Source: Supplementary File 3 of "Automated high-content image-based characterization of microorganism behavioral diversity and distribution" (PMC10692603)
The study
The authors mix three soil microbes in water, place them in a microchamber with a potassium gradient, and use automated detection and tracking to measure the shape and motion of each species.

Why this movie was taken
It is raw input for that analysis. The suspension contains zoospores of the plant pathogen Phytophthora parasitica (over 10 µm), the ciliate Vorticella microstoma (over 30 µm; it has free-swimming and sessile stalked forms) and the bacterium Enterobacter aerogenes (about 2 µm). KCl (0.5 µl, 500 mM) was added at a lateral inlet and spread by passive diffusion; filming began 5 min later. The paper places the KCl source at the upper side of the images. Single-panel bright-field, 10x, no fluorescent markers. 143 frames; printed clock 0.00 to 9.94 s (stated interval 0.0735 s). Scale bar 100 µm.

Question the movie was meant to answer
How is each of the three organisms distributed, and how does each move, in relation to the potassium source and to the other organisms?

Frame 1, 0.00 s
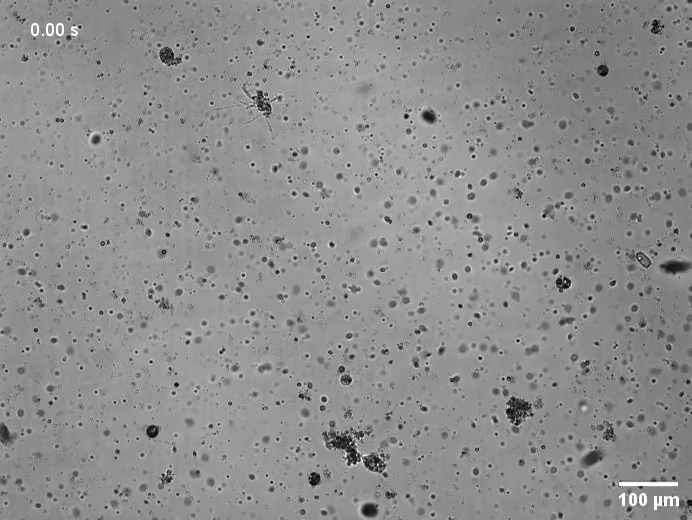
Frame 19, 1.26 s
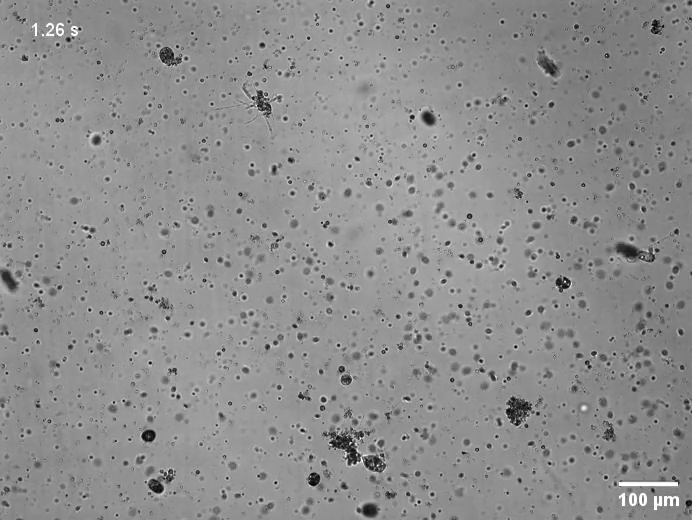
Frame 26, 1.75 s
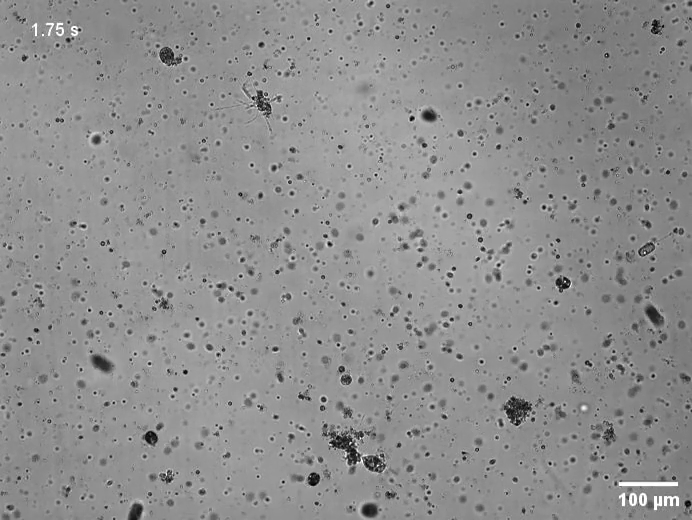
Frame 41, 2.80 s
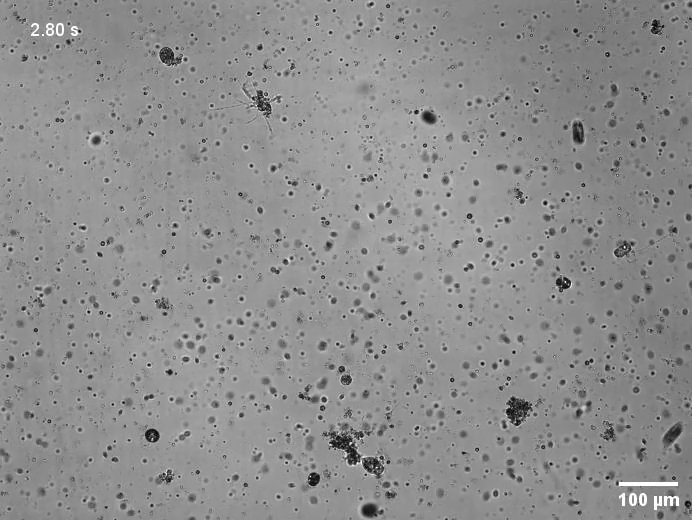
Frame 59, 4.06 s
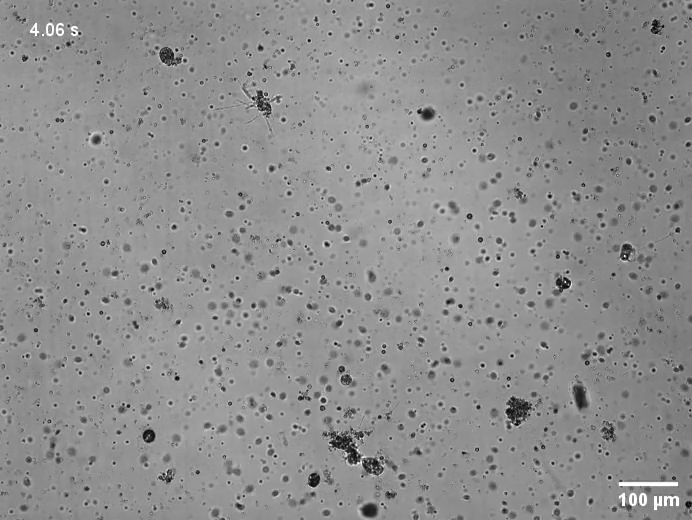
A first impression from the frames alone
The swimmer-free band needs exclusion that is still going on. In the sheets the source-side band stays nearly empty of larger moving zoospore-like bodies from first to last frame, and its oblique edge neither blurs nor advances. By the notes, swimmers move at about 130 µm/s in nearly straight runs and the band is 160-400 µm deep. Unimpeded swimmers could therefore cross it in roughly 1-3 s and blur the edge well within 10 s. So 'repulsion completed before filming' is not enough: zoospores must still be turning back, stopping on entry or leaving the focal layer. The notes' higher turn-back fraction near the margin (8/70 against 6/194) fits turning, but the margin was drawn from the same tracks. The slant suggests that the effective gradient, or another barrier, is not parallel to the image edge.

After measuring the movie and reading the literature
Zoospores keep turning back at potassium's edge
Beside a potassium source, swimming spores of a plant pathogen leave a nearly empty strip with a steady edge, because spores swimming towards the strip keep stopping for about 0.2 s and leaving nearly the way they came.

No movie here shows zoospores without KCl, so what causes the exclusion is untested. That exclusion continues during filming is well shown.

The first reader noticed that the strip nearest the potassium source stays almost free of swimming zoospores for ten seconds, and argued that something must still keep them out. A block of the strip held no detected swimmers while an equal block of field gave 2275 detections; field signal pasted into the strip was 98% recovered. The edge did not shift significantly (3.4±3.0 µm/s), though it is graded over about 160 µm and a few cells cross it.

I fixed the margin from the first three seconds and followed later swimmers. Of 27 heading for the band 45 µm inside it, 13 turned back and 2 went through; of 89 at a line 250 µm deep, 1 turned back and 53 went through. Pooled over three movies, 40 of 104 turned back and 14 went through at the edge, against 13 and 173 of 271 deep. Simulated swimmers with field-like turning would put about 29 cells per frame in the strip by 6.5 s; about 2 were seen.

Inbound cells halt for about 0.2 s and swim off at almost full speed. This resembles the active turning known in this species. In held-out frames, inbound cells at the edge stop-turn 0.63-0.87 times per second, against 0.11-0.18 deep and 0.05-0.13 for outbound cells in the same zone. Turns are nearer to reversal (163° against 127°). Outward exit is in excess of deep cells significantly only in mmc4.

Some evidence points to a second, smaller route. Lingering is commoner at the edge (16 of 104 against 14 of 271), and mmc4 has more slow cells and static bodies there, so some stopping is likely in that movie. Track loss is not raised, and passive drift is too slow to exclude swimmers. Layers outside the focal depth are unseen.

Earlier work reports repulsion by K+ and no effect of Na+ on swimming, so K+ is the likely cause. The cause of the slant is unresolved, and mmc4's edge is nearly level.

The source paper names negative chemotaxis and plots the empty strip, but gives no counted reversals or heading-dependent turning in its text, Figs 1-4 or graphical abstract. Literature already says potassium causes immediate directional changes, and the key 2019 paper could not be opened. I call this a new case of a known kind.

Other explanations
1. Repulsion finished before filming, no continuing response: rejected, about 2%. Null refilling is not seen and turn-back is raised in 3 of 3 movies.
2. Stopping or encysting on entry: a possible minor contribution, about 8% as main route. FOR: lingering raised at the edge (16/104 against 14/271, p=0.002); in mmc4 a raised slow fraction (0.20-0.29 within 60 µm against 0.06-0.07 deep), stop onsets (up to 0.13/s against 0.01) and static bodies just inside the edge (3.89 against 1.89 per 1e4 µm²). In main one bin (-20..0 µm) has 0.22 stops/s. AGAINST: inbound runs ending in a lasting stop 0, 2, 2 at the edge against 7, 11, 2 deep, no significant rise (few events); static bodies no denser in the main band (2.10) than the field (2.14), though aggregates contaminate the count.
3. Leaving the focal layer: about 5%. Loss is not raised (17/104 against 40/271) and blurred motion is missing from the band too. Far layers are unseen; no depth scan exists.
4. Flow: about 1%. Passive bodies within 60 µm drift at a median 4.6-13.6 µm/s, normal component about 1. In mmc4 at 60-150 µm drift is 11 µm/s towards the band (n=27), the wrong sign for exclusion.
5. Detector or background artefact: under 1%; implants recovered 98% and 97% in two movies.
6. Undirected turning and slowing at high K+: about 5%; turning depends on heading at the same edge, and slowing alone would not thin the band (inference).
7. Osmotic, chloride or KCl-unrelated barrier: about 15%, untested here. Published Na+ result is against the osmotic form.

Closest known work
Nearest opened: PMC9068220 (passages). P. parasitica in water; runs of about 1.0 s, stops of about 0.37 s, active flagellar turning: the same manoeuvre. It also says, citing Appiah 2005 and Galiana 2019, that potassium slows zoospores and causes immediate directional changes. Left as new: counts at a standing K+ edge, with turn rate and angle by heading.
- PMC7718214 (opened, passages): review; K+ gradients cause negative chemotaxis to below 1-4 mM, then swarming and aggregation. No turn statistics in the passages read.
- PMC7409359 (opened, passages): same isolate; K+ negative chemotaxis and aggregation; Na+ did not alter speed or trajectory.
- PMC11554144 (opened, passages): zoospores raise tumble rate in glutamate, an attractant (positive klinokinesis). Differs: attractant, and overall rate, not heading-dependent turning at a repellent edge.
- PMC12223298 (opened, passages): membrane proteome; no edge behaviour found.
- PMC6731506 (Galiana 2019), the probable closest source, is not in the open collection and could already hold such turning data. Appiah 2005 and Cameron & Carlile 1980 seen only as citations.

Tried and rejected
- First linker would break sharp reversals; replaced.
- Circular margin: answered with held-out frames in both directions.
- My earlier stop-turn counts used all frames, including those defining the margin; redone on held-out frames, one event per track, and they hold.
- My earlier statement that loss and stops do not differ hid a rise in lingering; corrected after separating the two.
- Edge advance: not significant in any movie.
- Static-body pile-up: none in the main band; mmc4 has an excess just inside the edge.
- Outward bias after the turn: 49/54 against 26/34, 37/42 against 28/37, 48/49 against 13/22; significant only in mmc4.
- Heading contrast not significant in some bins (main 30-60 µm p=0.2; mmc2 60-130 µm; mmc4 30-60 and 90-130 µm).
- In the main movie a few bins deep in the field also show slightly more inbound turning (300-450 µm: 0.08 against 0.05, p=0.035).
- Some slow or mislinked objects remain in the swimmer set (10th percentile speed 7 µm/s); speed thresholds were applied in tests.
- Cause of the slant: not determined.

